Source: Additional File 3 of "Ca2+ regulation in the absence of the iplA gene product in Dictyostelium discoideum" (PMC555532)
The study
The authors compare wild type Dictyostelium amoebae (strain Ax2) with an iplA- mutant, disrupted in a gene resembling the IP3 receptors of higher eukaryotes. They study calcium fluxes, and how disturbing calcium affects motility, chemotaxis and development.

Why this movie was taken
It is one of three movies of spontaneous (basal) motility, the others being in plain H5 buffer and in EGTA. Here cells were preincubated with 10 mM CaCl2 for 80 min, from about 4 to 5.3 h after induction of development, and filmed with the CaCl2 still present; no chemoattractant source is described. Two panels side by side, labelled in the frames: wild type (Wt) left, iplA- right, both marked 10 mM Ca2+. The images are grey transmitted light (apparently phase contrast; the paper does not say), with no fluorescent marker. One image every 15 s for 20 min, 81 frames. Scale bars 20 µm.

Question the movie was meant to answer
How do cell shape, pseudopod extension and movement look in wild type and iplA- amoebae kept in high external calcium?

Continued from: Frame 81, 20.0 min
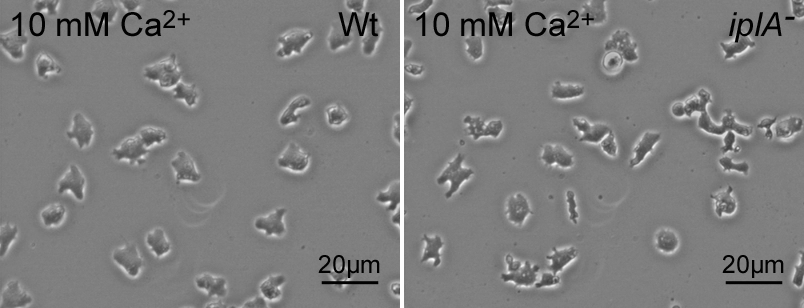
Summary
In these starved amoebae, actin-driven protrusion, cortical contraction and substrate adhesion compete. A cell travels only when one front suppresses its rivals and the rear lets go. In 10 mM Ca²⁺ both strains rebuild their edges within 15–30 s, yet most gain little ground: single cells drift at about 0.65 µm/min net in either strain. Wild-type cells begin compact and alternate between spheres and flat, pointed forms. Rounding is abrupt and individual (one collapses by 6.5 min), but spreading is partly shared: from 6.8 to 9.0 min 19 of 20 followed cells flatten, and a looser spreading follows after 18 min. Brief crawling steps of 6–8 µm occur from the first minutes to the last.

Most iplA- cells also protrude, round up and respread. A small body severed from its partner at 2.8 min becomes a slender runner at 7–9 µm/min until 8 min, then stops; two other mutant cells drift about 20 µm nearly straight. The giant iplA- cell goes from a knobbly mass to two lobes (5 min), partly regathers (7 and 11 min), and ends as part of a branched mass about 25 µm long. A small dark body from a neighbour joins it (9 min) and lets go (16 min), and a chain cell merges into its outline (15–17 min), so not every lobe is its own.

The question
Cells of both strains extend several short-lived pseudopods and rarely keep an axis, so IplA is not needed for basal protrusion, rounding, respreading or polarised runs. Wild-type cells start more compact (0.0 min), while iplA- cells are more often knobby, branched or irregular (0.0, 5.0, 14.8 min). By 20.0 min the ordinary cells overlap in form.

Median displacement per minute is about 1.4 µm in both strains here. In the buffer movie it is about 0.7 µm (wild type) and 1.9 µm (iplA-), and in EGTA, where cells are rounded, about 0.5 and 0.7 µm. High Ca²⁺ therefore does not immobilise either strain, and the strain difference seen in buffer is absent. This rests on one field per condition with automatic tracking, so it is suggestive only. Wild-type cells in buffer are also flatter and more irregular, so compactness goes with high Ca²⁺ rather than with the strain alone. Cytosolic Ca²⁺ was not measured.

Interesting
1. The giant iplA- cell forms waists and arms that regress (5.0, 10.0, 20.0 min) and adherent neighbours join and leave it. It may be multinucleate, with rival fronts pulling but failing to cut it. Giants of similar size also appear among wild-type cells in the buffer movie, so they need not reflect loss of IplA. Its coordinated remodelling is clear, one shared cytoplasm is only likely. Nuclear and membrane labels, photobleaching across the necks, and counts of giants in both strains would test this.

2. A broad, knobby iplA- cell in the lower left of its panel ends less than 1 µm from where it began 20 min earlier, although its margin changes throughout. Balanced protrusions or excess adhesion could hold it. The lack of net movement is certain, the cause is not. Actin and myosin II reporters with adhesion imaging could separate these.

3. Wild-type cells flatten together near 9 min, then round up again one by one; iplA- cells show no such shared phase. A relayed cAMP pulse is possible, since relay recurs every 6–7 min in other work (PMC12824319), and iplA nulls lack the Ca²⁺ response to cAMP (PMC5312093). The collective flattening is clear, its cause is speculative, and one field cannot establish a strain difference. Imaging cAMP and Ca²⁺ reporters with cell height, in both strains and in EGTA, would test it.

